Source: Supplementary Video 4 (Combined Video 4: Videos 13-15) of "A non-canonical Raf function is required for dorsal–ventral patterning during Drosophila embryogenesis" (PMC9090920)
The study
The authors examine what the kinase Raf does in early patterning of the Drosophila embryo, using Raf926, an allele with a 17-nucleotide deletion that causes a frameshift and premature stop. Mutant embryos come from mothers whose germline is mutant for Raf.

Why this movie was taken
To follow a mesoderm marker in live embryos. Twist-GFP (green) reports the Twist protein, used here as a marker of ventral mesoderm. Confocal imaging of late embryos, three panels side by side. Left (Video 13): wild-type embryo with twist-GFP. Middle (Video 14): Raf926 embryo with twist-GFP. Right (Video 15): brightfield view of the same embryo as the middle panel, included to check on its development. Each panel has its own clock in minutes, starting at 0; in the last frame the left reads 87 min and the other two 165 min. Scale bars 50 µm. Whether display brightness is matched between panels is not stated.

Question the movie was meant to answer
How does twist-GFP signal in a Raf926 embryo compare with wild type over time, in level and pattern?

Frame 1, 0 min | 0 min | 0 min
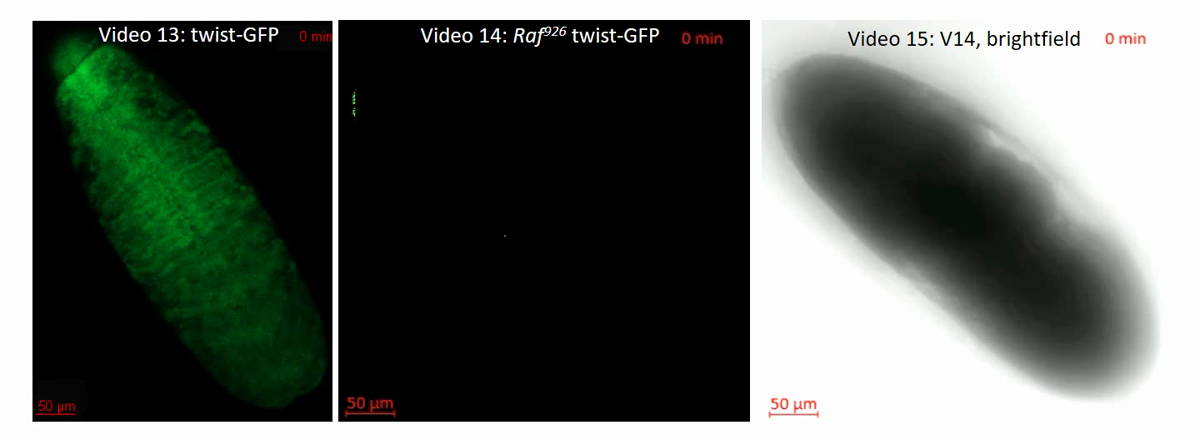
Twist is the transcription factor that commits ventral cells of the fly embryo to mesoderm. From other work, maternal Toll signalling drives Dorsal into ventral nuclei, Dorsal switches on *twist*, and Twist then helps sustain its own expression and activates *snail* and the genes for ventral furrowing. Raf sits in a different relay, carrying receptor tyrosine kinase signals through MEK to ERK. Early on it serves Torso at the two poles, and later the EGF receptor and the FGF receptor that helps mesoderm spread. A germline mutant for Raf deprives the egg of its maternal supply, so the experiment asks whether mesodermal Twist also depends on this kinase.

At the start the wild-type embryo already holds abundant Twist-GFP along most of its length, strongest toward the end with a transverse cleft. Its crosswise streaks probably reflect mesoderm or its derivatives in late segments, though single cells are not resolved. The Raf926 embryo shows no detectable Twist-GFP, only an isolated speck and a short broken streak at one end that trace no tissue, yet brightfield shows a full-sized, yolk-dense body with a paler rim and an irregular indentation along one flank. So an embryo is present, but its age and health are not yet clear. Low expression, delay or unmatched display settings could all explain the dark panel.

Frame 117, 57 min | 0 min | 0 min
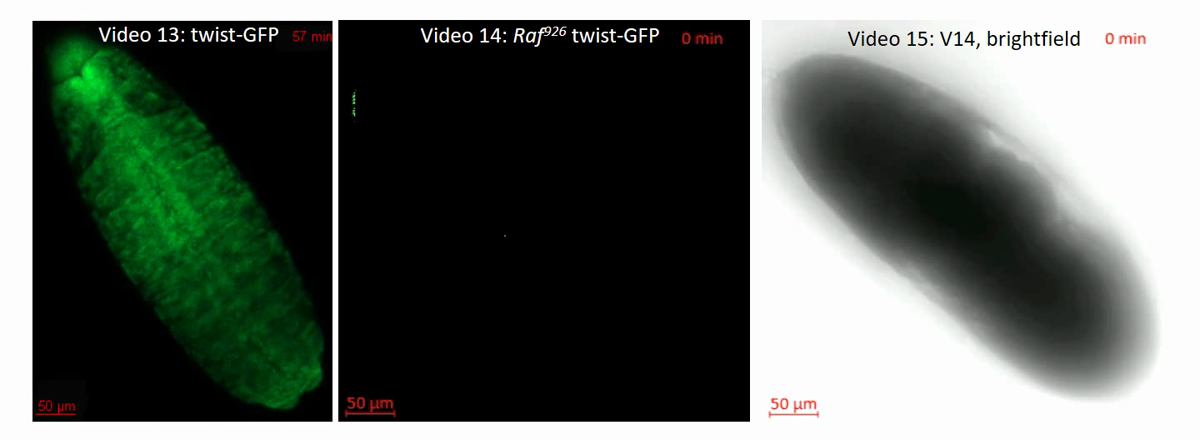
The wild-type embryo keeps its Twist-GFP tissue and reshapes it while the reporter rises nearly everywhere over an hour. The lengthwise band brightens by about a fifth, but the trunk beside it gains about a quarter and the opposite pole roughly doubles, so Twist-GFP is not simply being drawn into the band. Instead the band's dark midline seam deepens, the bright tissue beside the cleft tightens into a compact two-lobed mass, and an oblique step appears on each flank where that end meets the trunk. The trunk's crosswise streaks become somewhat coarser, and the opposite pole becomes notched. These slow changes fit mesoderm being rearranged or subdivided as the embryo changes shape. In normal embryos, early Twist becomes modulated into segmentally repeated high and low domains that bias cells toward body-wall muscle or toward visceral and other fates, so the coarser pattern may reflect that, though no fates are resolved here. New reporter, slow GFP maturation or tissue moving into focus could each contribute to the brightening. The band's inner end barely shifts, so germ-band retraction is not evident.

The Raf926 clocks still read 0 min: that embryo has not yet begun to play, so its unchanged darkness is not evidence of lasting Twist loss.

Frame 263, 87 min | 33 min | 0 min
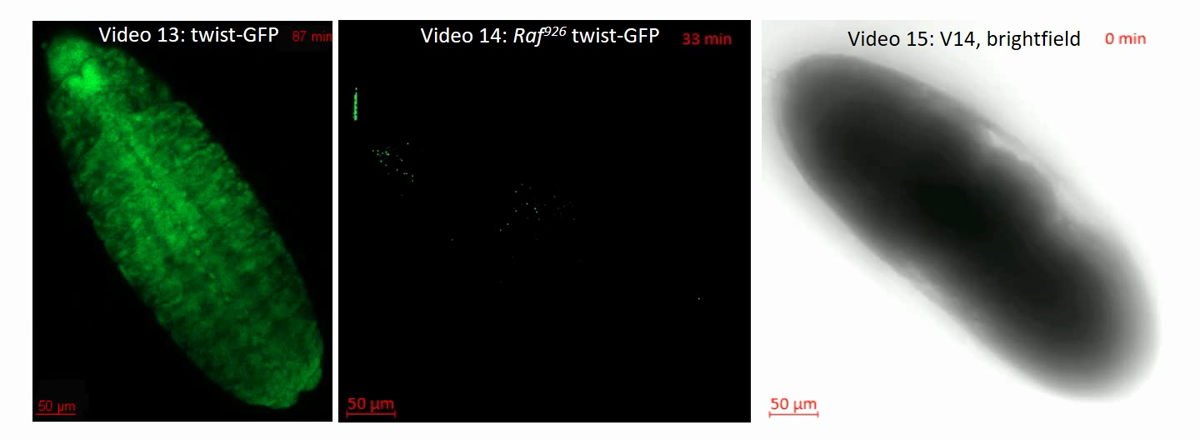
The wild-type embryo goes on brightening and subdividing its Twist-GFP tissue until its record ends at 87 min. The lengthwise band still gains, but the trunk on either side gains proportionally more, while the band's dark midline seam extends toward the cleft and the two-lobed mass there tightens a little further. The flank becomes notched at intervals and the oblique step near the cleft deepens, probably as segmental furrows form and divide ectoderm and underlying mesoderm into repeated units. The inner end of the band stays in place, so germ-band retraction is still not evident.

The Raf926 embryo now runs for 33 min and gains only sparse specks, in one loose cluster toward one end and another near mid-body. They form no band or segmental blocks. The clusters recur in the same two neighbourhoods from about 24 min, so they are more than random detector noise: faint Twist-GFP just crossing the display threshold or yolk autofluorescence could produce them. The straight streak was there from the start and lies on the embryo's end, where it is probably autofluorescent eggshell. So Twist is undetectable or very low so far, and whether this embryo is developing remains open, since its brightfield record has not started.

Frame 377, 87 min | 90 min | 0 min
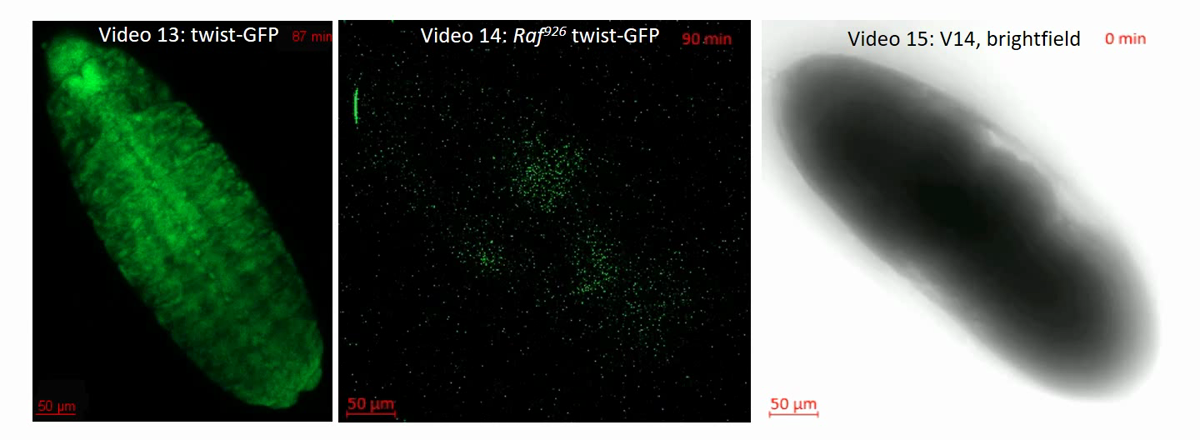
The Raf926 embryo now gives faint, localised fluorescence and moves some of it, yet it still builds nothing like the wild type's continuous Twist-GFP tissue. The cluster near one end brightens into a short flank streak at 42 min and then dims, but it does not vanish: a small patch continues along the same flank, covering about 80 µm by 90 min at 1 to 2 µm per minute. Such steady travel means material inside the embryo is being carried, probably yolk or a fold of tissue, and makes noise an unlikely source.

A larger mid-body patch thickens from about 60 min and creeps roughly 20 µm toward the opposite flank, and a third patch appears farther along the body. Specks also rise across the empty field, and the streak on the embryo's end strengthens, so noisier detection or stretched display explains part of the gain. The patches are denser than that background, so some signal belongs to the embryo: weak, late Twist-GFP, or yolk autofluorescence.

By 90 min, about the length of the wild-type record, no midline band or segmental blocks have formed. This fits severely reduced Twist, though starting ages may differ and the embryo's brightfield record has yet to start.

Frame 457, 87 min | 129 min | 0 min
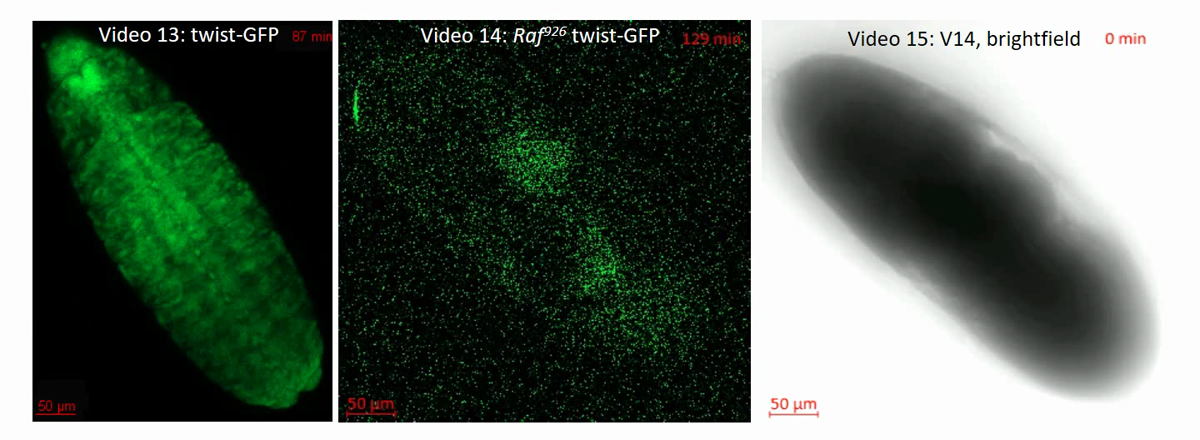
The Raf926 embryo holds its weak fluorescence in a few broad domains, still without the midline band or repeated blocks of the wild type. The mid-body patch gains on its surroundings until about 108 min and then levels off at roughly 60 µm across. Its neighbour toward one end becomes wedge-shaped and trails into a diffuse zone, while the small flank patch stops travelling at about 93 min and loses definition. At that size the main patch is far larger than one cell, so it must be a tissue or a yolk mass.

The patch broadens as it brightens, so it gives no sign of being compacted, and a wider outline is expected when faint edges cross the display threshold. Weak Twist-GFP in disorganised mesoderm is possible, but so is autofluorescent yolk, which in normal embryos gathers inside the forming midgut. Specks rise steeply across the empty field by 108 min, so the overall brightening cannot be read as *twist* switching on. Mesodermal Twist therefore still appears severely reduced and mispatterned, and the unplayed brightfield record leaves developmental progress unresolved.

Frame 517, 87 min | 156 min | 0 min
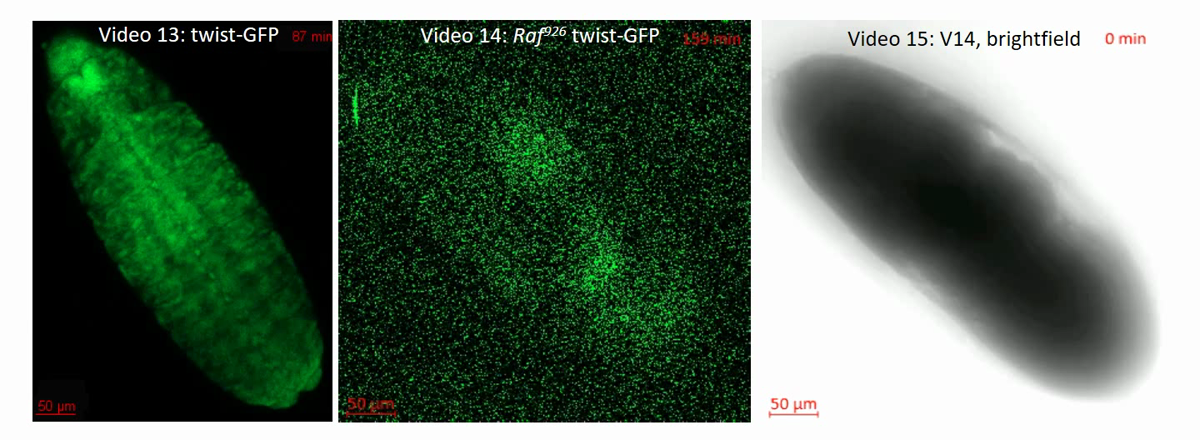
The Raf926 embryo holds its weak fluorescence in the same few domains for nearly another half hour, adding no midline band or segmental blocks. The mid-body patch stays within a few micrometres of its place and keeps its size, with an edge that blurs and sharpens from one moment to the next. Its neighbour alternates between compact and elongated with no steady direction, and the diffuse zone beyond it persists.

Specks thicken late across the whole field, including outside the embryo, so the final brightening is largely background. The patches gain no contrast against it, giving no sign of Twist building up. In normal embryos, Twist helps to maintain its own expression (PMC4051702), so mesoderm that had crossed that threshold should accumulate reporter well above this level. A stable, low signal suits autofluorescent yolk, although a small Twist-expressing remnant remains possible. Whether the embryo is arrested or still developing cannot be judged until its brightfield record plays.

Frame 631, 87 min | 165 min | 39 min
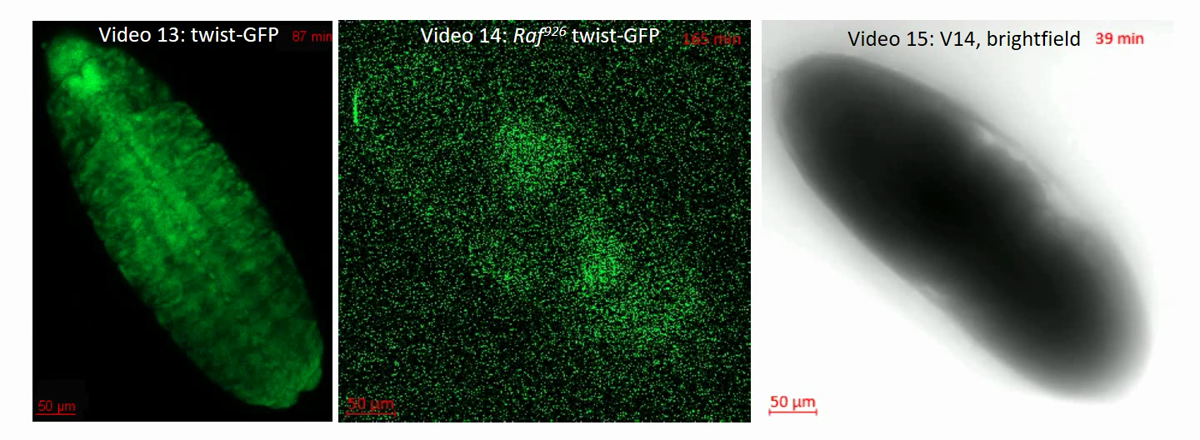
The Raf926 embryo ends its fluorescence record at 165 min with the same faint domains and no midline band or segmental blocks, so it never assembles a wild-type Twist pattern in nearly twice the wild-type recording time.

Its brightfield record now runs to 39 min and shows slow movement. Along the flank opposite the indentation, pale, irregular material slides roughly 20 µm toward the end nearer the notch, probably surface tissue being drawn along over the yolk. The picture and its scale bar jump together as this record starts, so that step is not a contraction. The indentation and its clear gap under the envelope persist with only slight softening, while the yolk stays densely packed. No segmental furrows or gut subdivisions appear, although thick yolk could hide internal movements.

If the panels were recorded together, this stretch matches the period when Twist-GFP was nearly undetectable. The late fluorescent haze fills the same outline as the brightfield body, so the two views share a field: the patches lie within the embryo, the main one beside the gap and another beside the notch. That favours an embryonic source without separating weak Twist-GFP from yolk autofluorescence.

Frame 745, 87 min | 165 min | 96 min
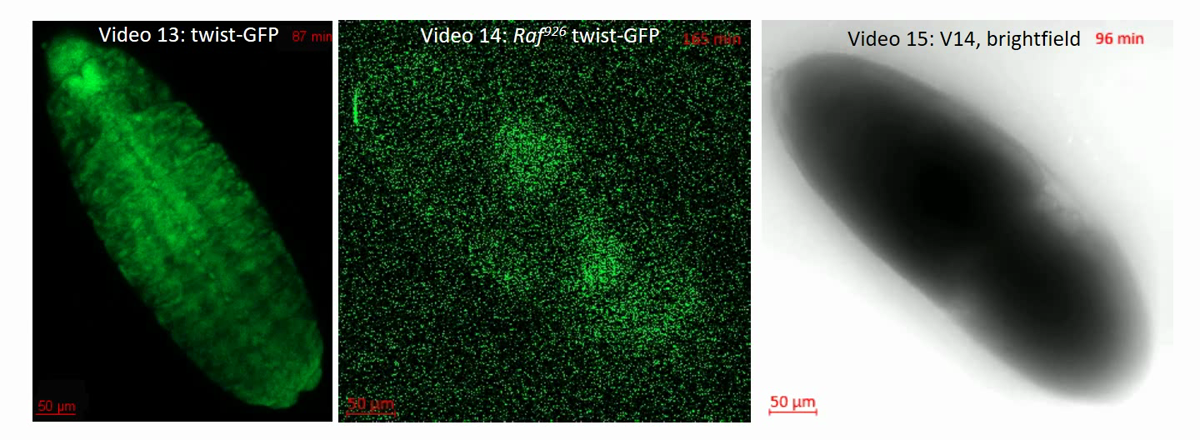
The Raf926 embryo is actively reshaping. Between about 48 and 60 min the long, irregular gap along the indented flank closes toward mid-body, leaving that surface smooth and the indentation confined to a deeper notch. Pale, lobed, yolk-poor material then gathers in the notch. On the opposite flank, the pale material that had been sliding along the surface nearly stops opposite the notch, and from about 66 min it extends inward as a pale inlet. The dark yolk between them narrows to its tightest at about 85 to 100 min, so a waist partly separates it into two masses.

Cells or folded epithelium are probably displacing yolk from both sides, although contraction of the yolk mass itself could contribute. In *fog* and *torso-like* mutants, which fail to invaginate the posterior midgut, the extending germ band buckles (PMC4636290). Similar folding is possible here because Raf acts below Torso, but tissue identity is unresolved.

If the panels share a clock, this remodelling overlaps the thickening of the faint patches, so redistributed yolk could contribute to them. Low Twist-GFP therefore cannot simply reflect an inert embryo.

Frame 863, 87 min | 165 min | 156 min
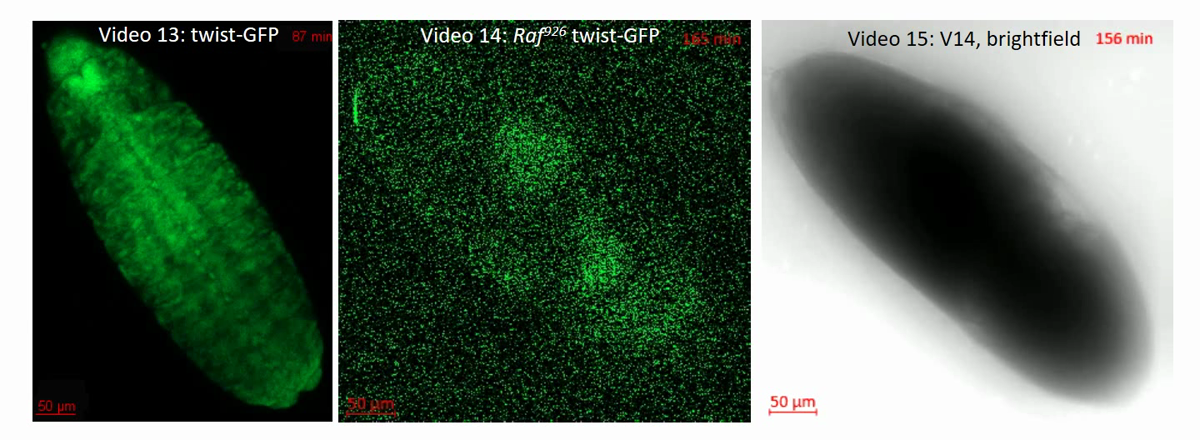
The Raf926 embryo keeps moving but undoes part of its waist, so the two yolk masses I described at 96 min were a transient shape and not the start of a lasting division. The pale inlet on the opposite flank shrinks back toward the surface, mostly by about 135 min, and dark yolk again runs nearly unbroken through mid-body. The notch on the indented flank becomes shallower and shifts slightly toward the nearer end, while its pale, lobed material flattens against the yolk. A paler rim also widens along the flank toward the other end.

Folded tissue is probably slipping or relaxing and letting yolk flow back, though tilt could contribute. In normal embryos, midgut constrictions persist and multiply, so this reversal argues against orderly gut subdivision.

If the clocks match, the faint fluorescent patches stayed put while the yolk rejoined. That weakens my yolk-redistribution explanation for them without proving Twist-GFP, since confocal and brightfield sample different depths.

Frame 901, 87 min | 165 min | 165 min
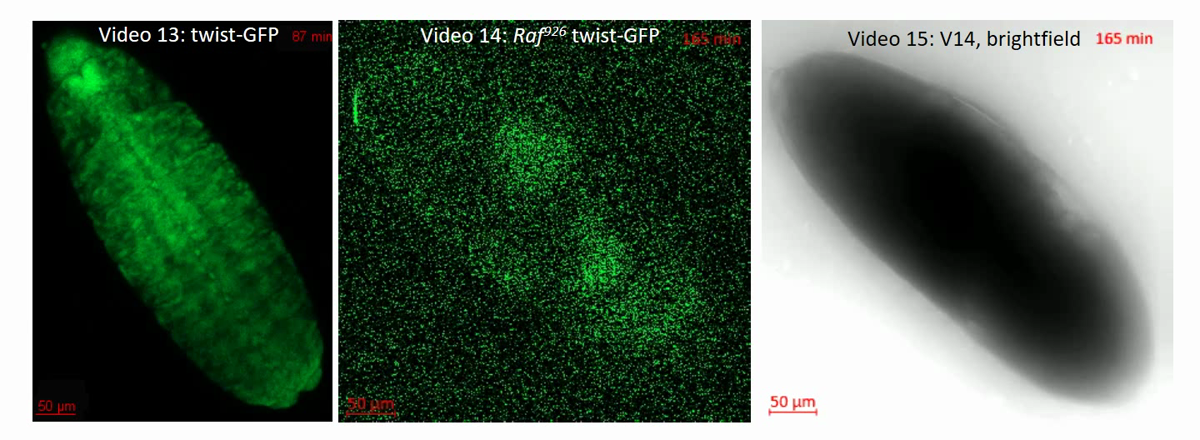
The Raf926 embryo still changes at its surface when its record ends, but it does not return to a waist or form new yolk divisions. A thin, pale slit appears between 159 and 162 min within the rim of the indented flank, on the far side of mid-body from the notch, already about 40 to 50 µm long, and reaches roughly 60 µm by 165 min. The surface tissue may be pulling slightly away from the vitelline envelope there, letting fluid in, although such sudden appearance also suits a shallow fold or sheet edge entering focus. The notch and its pale lobes barely change, and the yolk stays joined.

Overall, the wild type maintains abundant, patterned Twist-GFP, while this mutant changes shape yet shows only faint, unpatterned signal. That supports a severe loss of Twist-GFP when maternal Raf is missing. One embryo, with unknown staging and display matching, cannot show by itself where Raf acts. In companion recordings from the same study, Raf926 embryos are reported to lack a ventral furrow and discernible nuclear Dorsal-GFP. That points to *twist* never being switched on, as in dorsalized embryos from *gd* mothers, which express neither *twist* nor *snail* (PMC11466282).

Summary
Twist commits ventral cells to mesoderm. From other work, Dorsal switches on *twist*, Twist helps maintain its own expression (PMC4051702), and Raf relays receptor tyrosine kinase signals such as Torso's at the poles. The wild-type embryo starts with abundant Twist-GFP in crosswise streaks and brightens nearly everywhere by 87 min: the lengthwise band by about a third, the trunk beside it by about half, and the pole opposite the cleft about twofold. The band's dark midline seam deepens and a two-lobed mass tightens near the cleft, probably as mesoderm is rearranged and subdivided.

The Raf926 embryo shows only a speck and a streak on its end at 0 min and sparse clusters from about 24 min. One small patch travels about 80 µm along a flank between 42 and 90 min, and broader faint patches persist to 165 min, but they never form a band or blocks. The field outside the embryo brightens too, and after about 108 min the main patch gains nothing on it. Brightfield shows that this embryo is not inert: pale material slides along one flank, a gap closes at 48 to 60 min, a waist is tightest at about 85 to 100 min and largely relaxes by 135 min, and a surface slit appears at about 162 min.

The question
Twist-GFP is far weaker in the Raf926 embryo and lacks the wild-type pattern. The movie answers this partly: the difference in pattern is clear, but its size is not measurable. The wild type is strongly labelled at 0 min and has a seamed band and a coarser trunk pattern at 87 min, whereas the mutant is almost dark at 0 and 33 min and shows only diffuse patches over noise at 156 and 165 min. Brightfield at 96 and 165 min shows a moving embryo, which argues against simple inertness. One embryo per genotype, unmatched staging and unknown display settings leave open from this movie alone whether Raf acts on starting Twist, maintaining it, or only indirectly. The study's companion movies favour a failure to start: Raf926 embryos are reported to show no ventral furrow and no discernible nuclear Dorsal-GFP, and dorsalized *gd* embryos likewise express no *twist* (PMC11466282). How Raf would reach Dorsal is not shown.

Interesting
1. The mutant's yolk is partly pinched into two masses by 96 min and then rejoins. Folded tissue may be pushing inward and slipping back, perhaps from germ-band buckling like that of *fog* and *torso-like* mutants (PMC4636290), or because dorsoventral patterning is lost. In the companion movies one Raf926 embryo also relaxes a mid-body waist, while another keeps dividing into separate masses, so reversal is not the rule. The cause is a guess. Membrane-labelled light-sheet imaging, compared with *torso* and *dorsal* mutants, would test it.

2. The mutant's small flank patch travels and then stops, while the main patch moves little from about 108 to 165 min even as the yolk rejoins, if the clocks match. The travel shows embryonic material, but it could be a Twist-expressing remnant or autofluorescent yolk. Confidence about the source is low. Raf926 embryos without the transgene, spectral imaging, and Twist antibody or *twist* RNA staining would separate these.

3. The wild type's Twist-GFP rises across the whole embryo, most strongly in proportion at the pole opposite the cleft, while its midline seam and two-lobed mass sharpen. New Twist, slow GFP maturation or tissue entering focus could each cause the rise. I am moderately sure of the reshaping and unsure of its cause. Nuclear tracking with a *twist* transcription reporter and segment markers would tell whether cells move or expression changes.

